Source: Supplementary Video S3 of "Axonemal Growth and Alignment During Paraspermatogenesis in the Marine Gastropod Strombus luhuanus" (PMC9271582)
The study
The authors follow how axonemes form and become arranged in parasperm (non-fertilizing sperm) of a marine snail, and how mature parasperm move. Mature parasperm carry globular bodies and two lateral undulating membranes, each containing many axonemes. The authors define the round end as anterior and the flattened, streaked end as posterior.

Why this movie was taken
It is part of the motility analysis. Untreated sperm from the sperm duct, which holds mainly mature eusperm and parasperm, were diluted in artificial seawater on a BSA-coated glass slide and filmed by differential interference contrast microscopy, without fluorescent markers. Single panel. Recorded at 200 fps and shown at 0.15x speed, so probably about 5 ms per frame (inferred); no clock is visible. The words "Anterior" and "Posterior" are fixed overlays; yellow arrows may also be overlaid. Scale bar 20 µm.

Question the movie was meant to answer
How do waves travel along the undulating membranes of this parasperm, and how does the cell move?

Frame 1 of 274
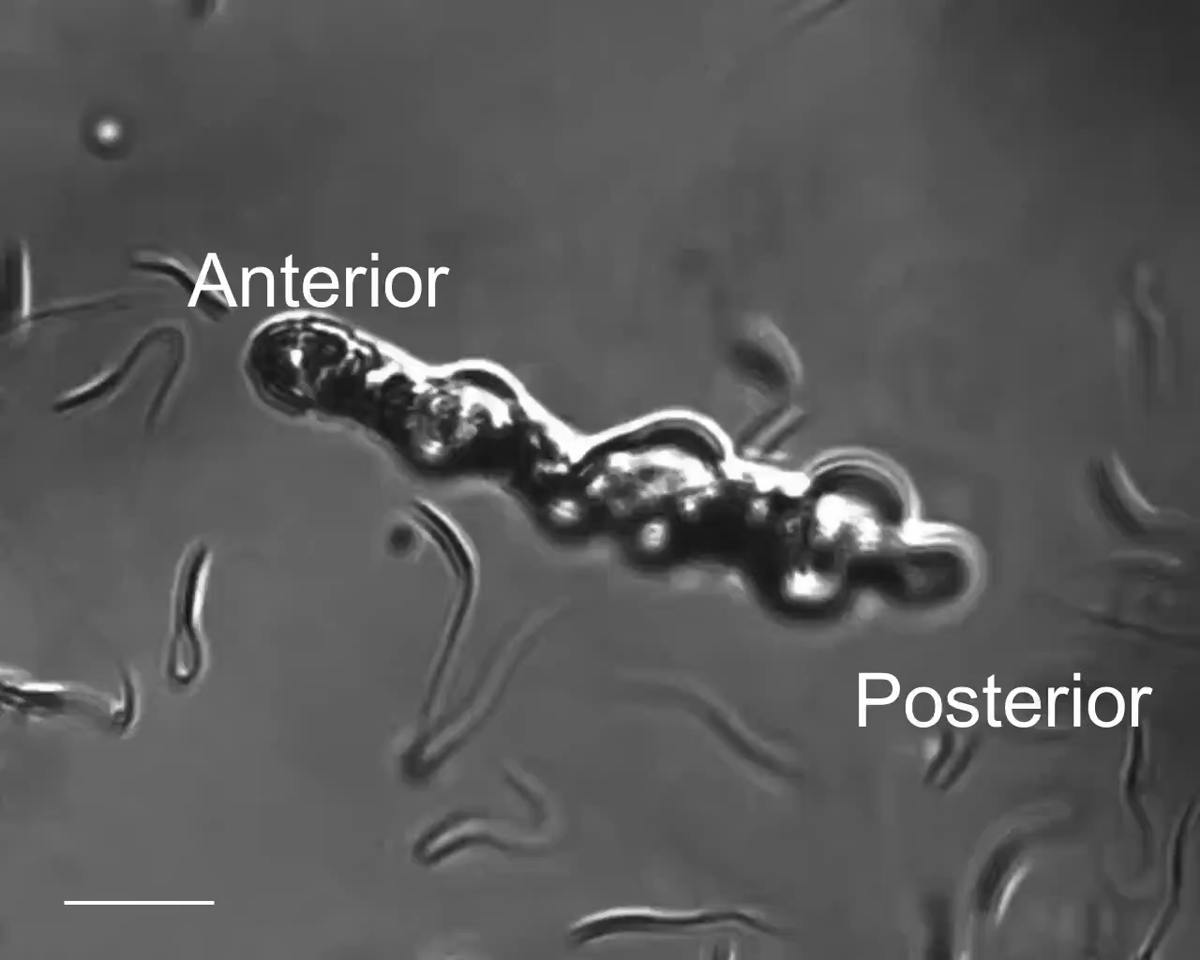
This is a mature parasperm, a sperm cell that cannot fertilize. It is roughly 100 µm long. In this species such cells carry about 50 globular bodies (PMC13657279), but they are not clearly resolved here. Instead of one tail, the cell carries many axonemes within two lateral undulating membranes. In axonemes generally, ATP-driven dyneins slide neighbouring microtubule doublets, and because the doublets are tethered, sliding becomes bending. For a broad, smooth wave to form, the axonemes in a membrane must bend nearly in step, probably through mechanical and hydrodynamic coupling. The movie asks which way those waves run between the rounded anterior and flattened posterior ends, and how the cell moves as a result.

Here one membrane is already bent into a wave train: three arches lift off one flank, their crests about 25 µm apart, with the membrane lying close to the body between them. Several bends therefore coexist along the cell, as expected if new waves start before earlier ones have run out. The rounded bulges on the opposite flank are either bends of the second membrane or fixed lumps in the cell body; only movement can tell these apart. Slender eusperm, the fertilizing type, lie around the cell, some sharply bent or looped. A single frame cannot reveal wave direction, or even prove active beating.

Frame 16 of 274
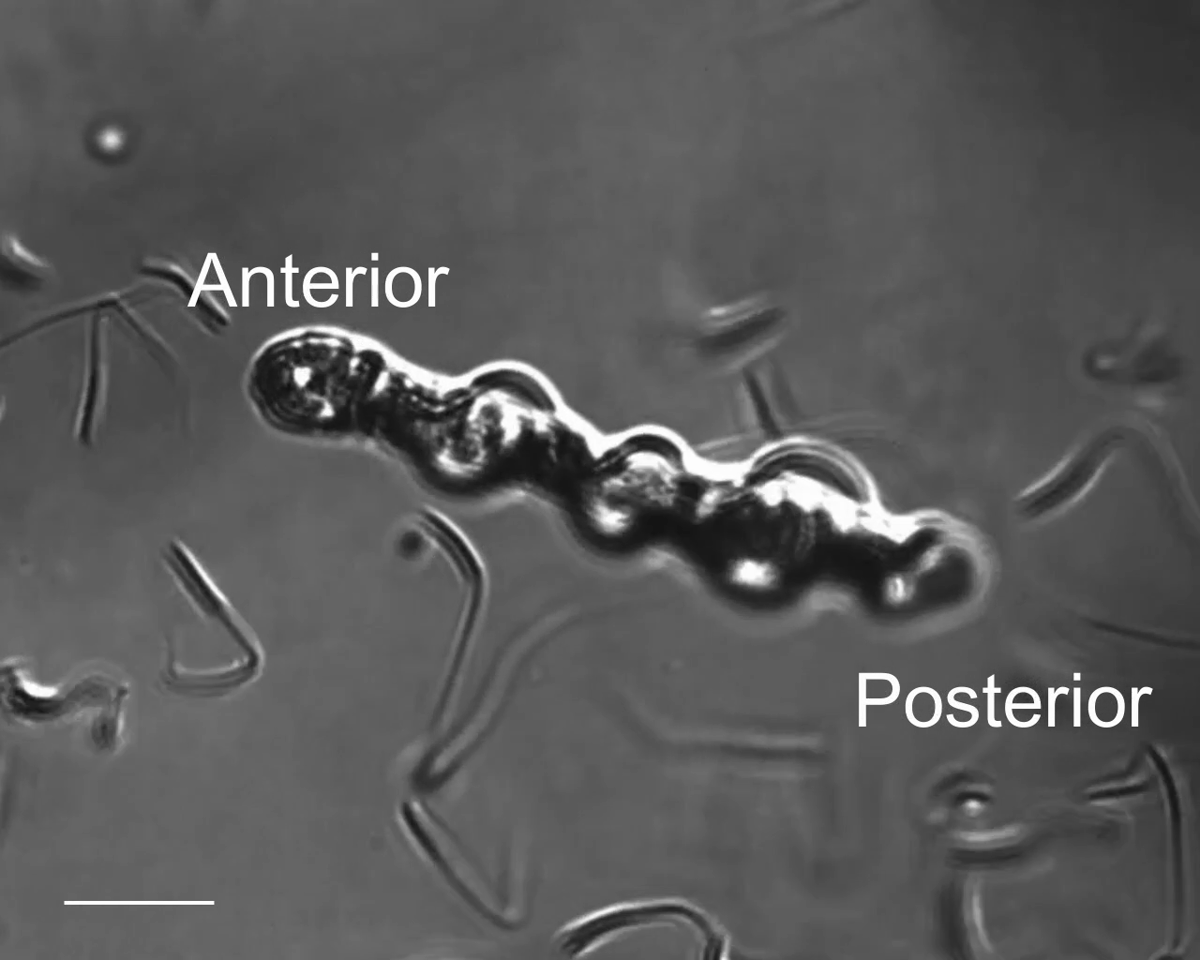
The parasperm is actively beating, and its bends run from the posterior toward the anterior. Two posterior arches keep their shape while shifting forward, and a fresh arch rises near the posterior tip as they advance. The pattern repeats every 11 frames; at an inferred 5 ms per frame, that is about 18 Hz, with bends travelling at roughly 400 µm/s. Dynein activity is therefore probably cycling in step across the bundled axonemes, with bends starting posteriorly.

The leading arch flattens around mid-body, whereas the anterior arch shifts only about 2 µm, and in the opposite direction, so the anterior axonemes may not be following the posterior beat. Bulges on the opposite flank advance with the waves, so they are probably bends of the second membrane.

Forward-running waves on a smooth membrane should push a free cell posterior-end first, the backward mode known for this species (PMC13657279). Yet the body barely moves beyond the small drift shared by a nearby particle, perhaps because of drag or contact with the glass.

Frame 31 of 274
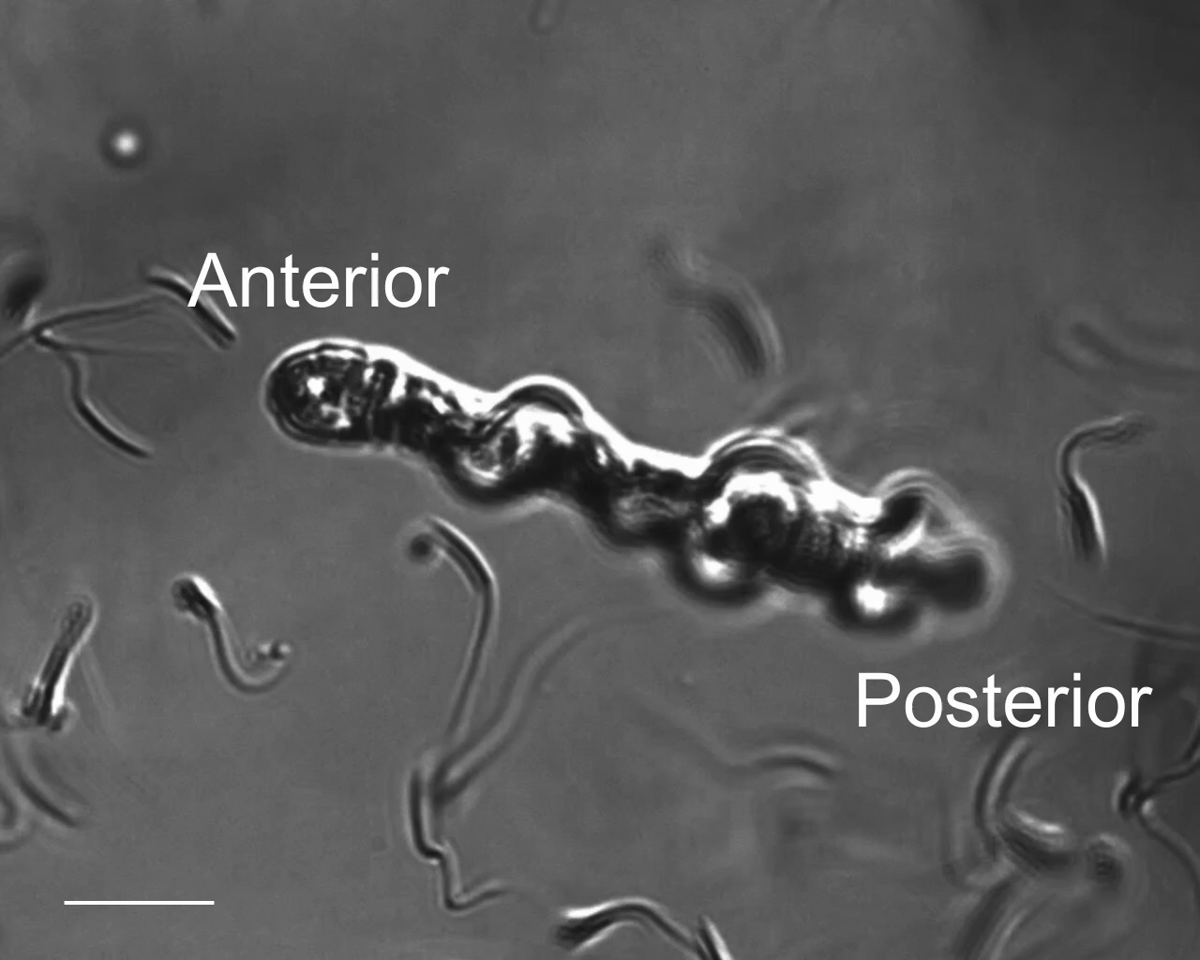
The parasperm keeps up a steady rhythm, launching bends at the posterior end and sending them forward. Over about one and a half cycles, an arch forms near the posterior tip, moves up the flank and sinks at mid-body as the next rises behind it. This again takes about 11 frames, supporting the earlier 18 Hz estimate, so the dyneins probably switch activity on a stable cycle.

Bulges on the opposite flank travel at much the same speed and sit nearly across the body from the arches. The two membranes therefore seem to beat close to in phase, probably coupled through the shared body or surrounding fluid; a single view cannot exclude one membrane wrapping around.

The anterior bend flattens and rises again with the posterior beat, but it also creeps about 2–3 µm back toward the posterior, and the bulge opposite it creeps the same way. It is therefore probably driven in its own right, although waves arriving from behind may flex it passively too. The body shifts only about 2–2.5 µm along its length, close to the drift of its neighbours, so these waves still produce no clear swimming.

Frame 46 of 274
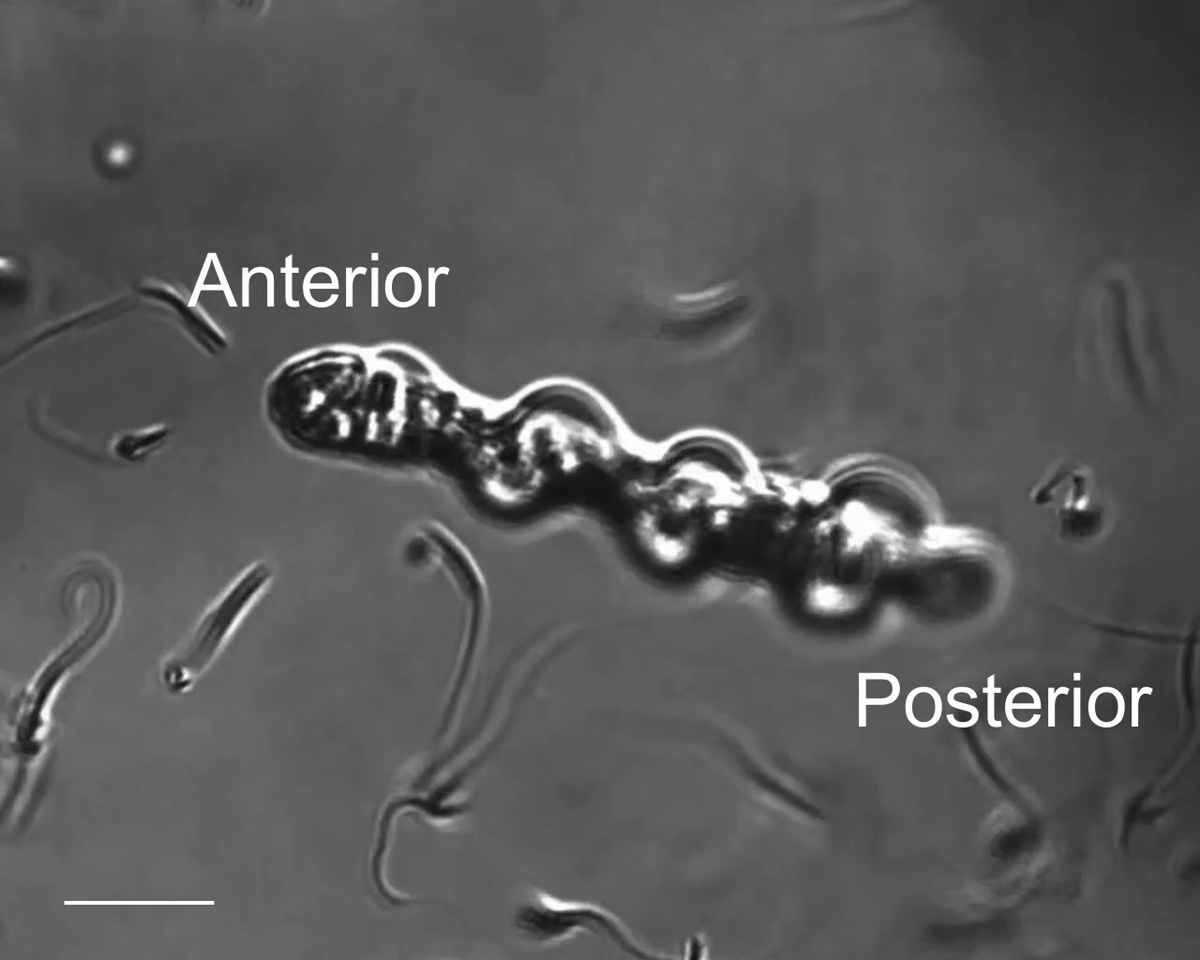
The parasperm now seems divided into two mechanical domains. In its posterior half, the membranes keep the same rhythm: arches form near the tip, run forward and die out at mid-body, returning to nearly the same shape after 11 frames.

Anteriorly, bending builds without running forward. The slow arch grows taller and its crest shifts about 3 µm further back toward the posterior. A second, low bend appears just behind the rounded end and persists. The anterior axonemes are therefore probably generating force themselves, since passive flexing by arriving waves should rise and fall with the posterior beat. They seem to be sending a slow, opposing wave backward.

The cell and a nearby particle both sway sideways by 1–2 µm, so they still share some drift. Along its own axis, the rounded end gains only about 1 µm posterior-first on its neighbours, as expected if the cell pushes weakly or is partly held by the glass.

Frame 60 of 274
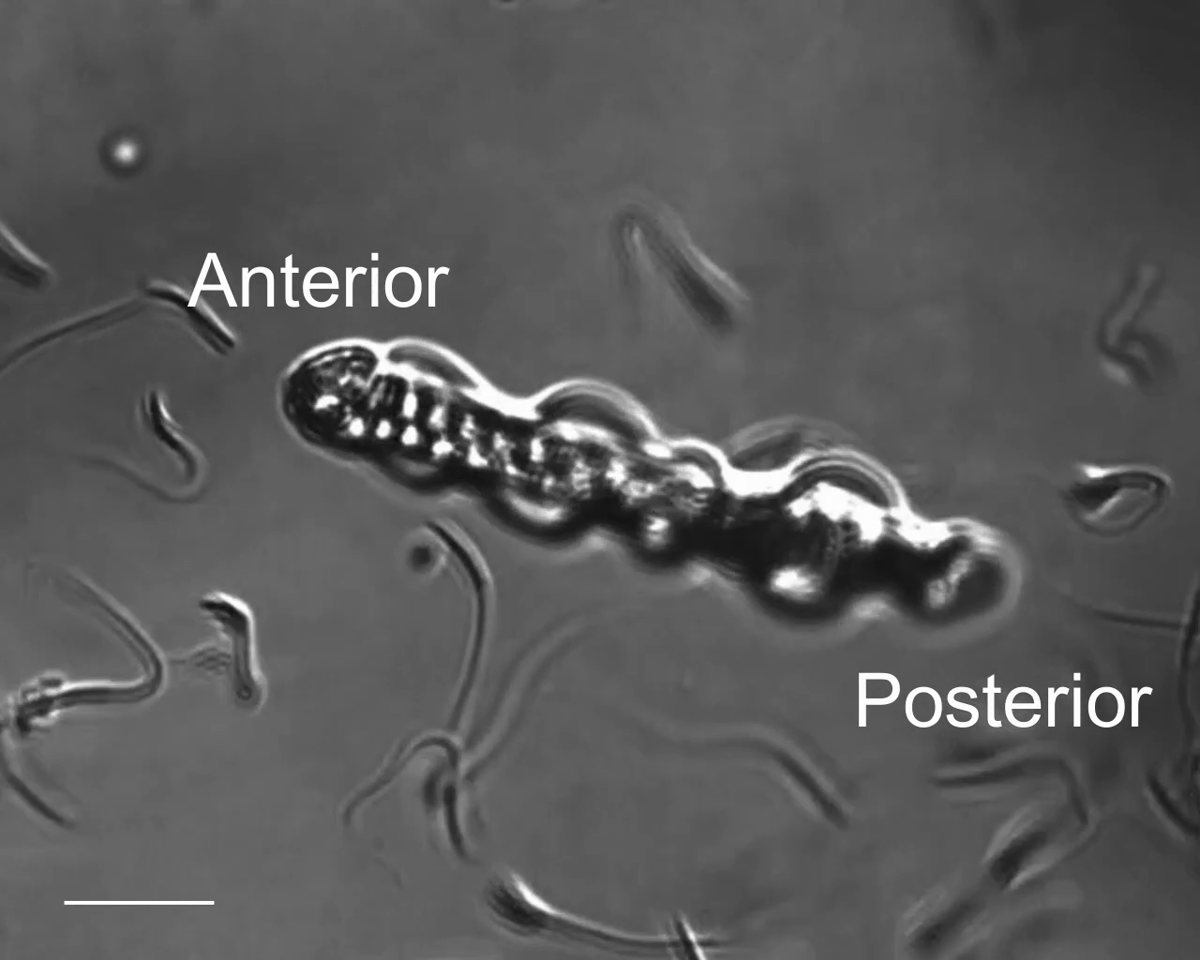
The parasperm is now showing opposing bend movements more clearly. Its posterior arches still run forward and dwindle at mid-body, while both anterior arches creep backward and the foremost grows taller and broader. The second arch has moved about 2–3 µm posteriorly beyond the body's own shift, adding to the earlier creep. This is roughly tenfold slower than the posterior waves, so the anterior axonemes are probably holding or slowly building bends rather than completing fast beat cycles.

The posterior rhythm still takes about 11 frames, or 18 Hz, so the fast beat runs on unchanged beside the slow one.

As the leading posterior arch shrinks, a blurred arch appears just behind it. This could be the second membrane or part of the same one turned out of focus, so the waves may not vanish completely at mid-body.

The cell shifts about 2 µm posterior-first, roughly 1 µm beyond neighbouring objects: the expected direction, but too little to establish swimming.

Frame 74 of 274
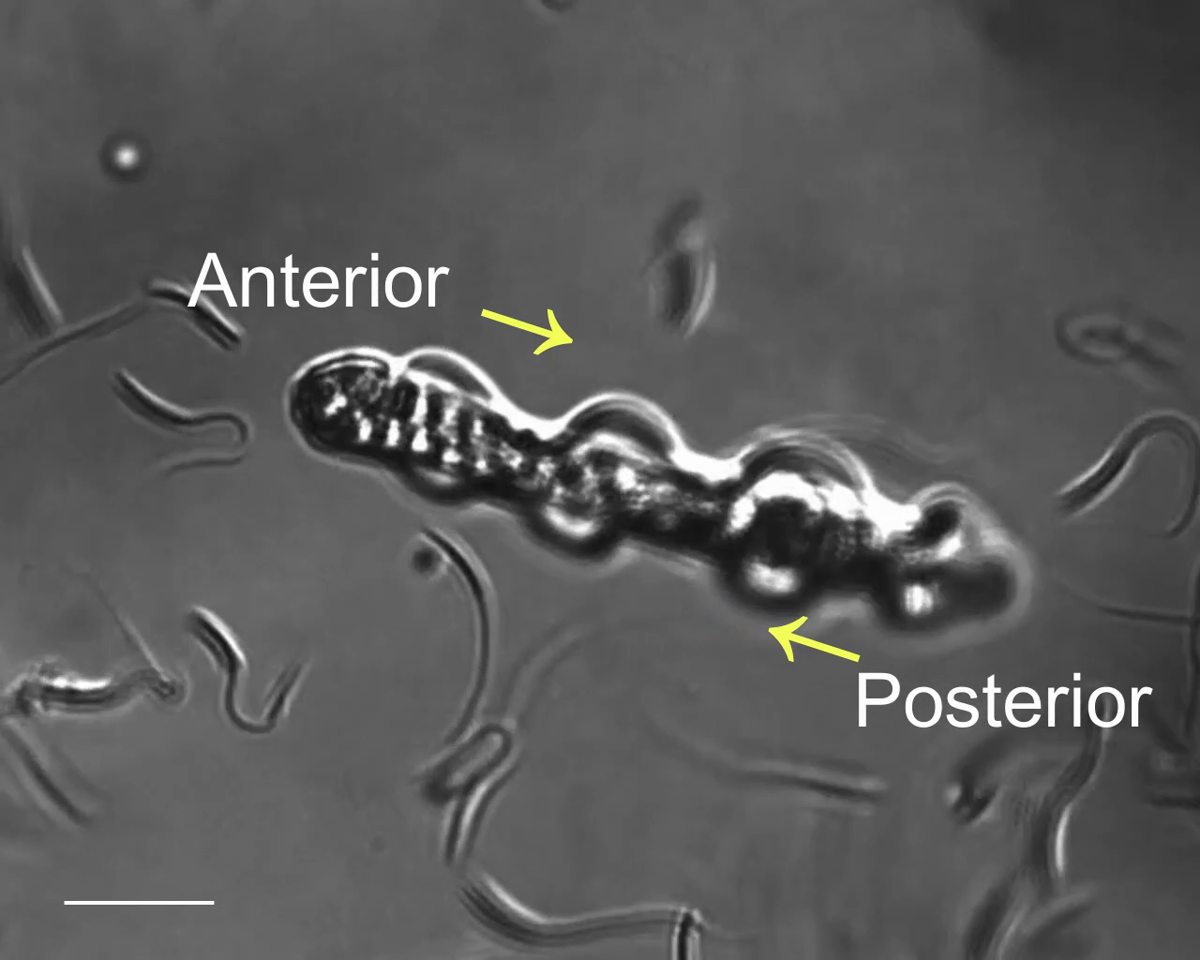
The parasperm keeps running two wave systems toward each other, and the authors' arrows now mark the same directions: anterior bends moving backward, posterior bends moving forward. The second anterior arch gains roughly another 3 µm toward the posterior beyond the body's own shift, and the foremost about half that. Because this repeats over successive intervals, I now read it as a slow backward wave rather than a stalled bend. At about 40 µm/s it is still far slower than the posterior waves, so dynein switching is probably regulated differently in the two regions. In this species parasperm first swim backward with fast posterior-to-anterior waves and later switch to slower forward swimming with anterior-to-posterior waves (PMC13657279), so this cell may be caught with both modes running at once.

Posterior arches still shrink as they reach mid-body, nearly repeating after 11 frames. The blurred arch also returns at the same phase, favouring a membrane moved by the posterior beat.

The cell shifts only about 1 µm posterior-first, slightly more than neighbouring particles. Opposed thrusts could partly cancel, besides any hold by the glass.

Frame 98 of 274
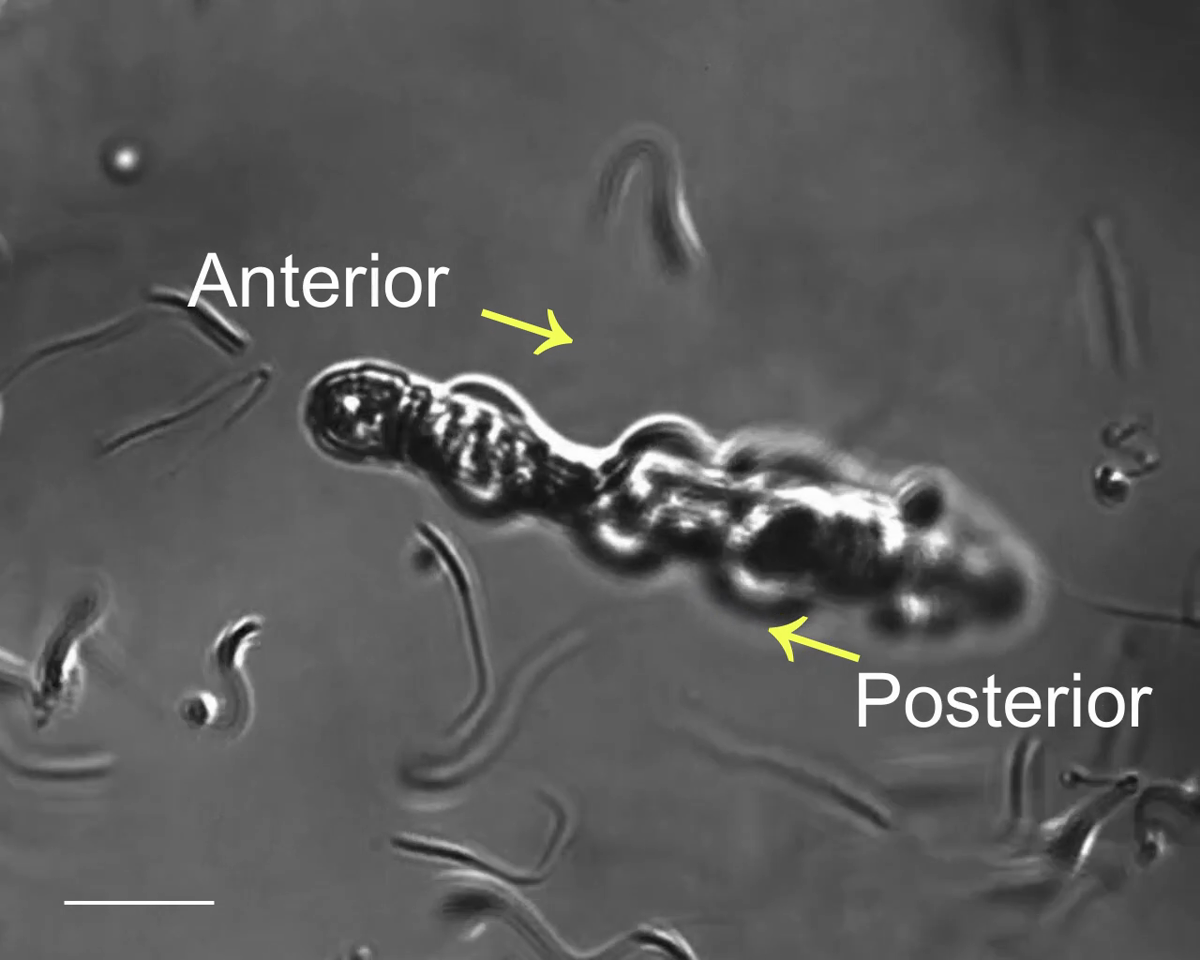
The anterior wave system is bringing its second bend up to the fast posterior waves. The second arch has moved about 4–5 µm backward relative to the body and the foremost about 3–4 µm, while the bulges opposite them travel along. Both membranes therefore seem to carry this slow wave, close to in phase. Posterior arches still run forward but shrink against the second arch, and the meeting zone itself stays near mid-body, some 50–60 µm behind the rounded end. The two waves probably can't pass through one another because the same stretch of membrane would have to bend both ways.

The posterior pattern still repeats about every 11 frames, near 18 Hz, so the arriving slow bend does not change the rate of the fast beat. The latest posterior arch looks low and blurred, through weaker bending or tilt out of focus.

The cell now clearly advances posterior-first, about 2 µm past its nearly stationary neighbours, or roughly 20 µm/s. This suggests that the fast posterior waves outpush the slow anterior ones, and that any hold by the glass is incomplete.

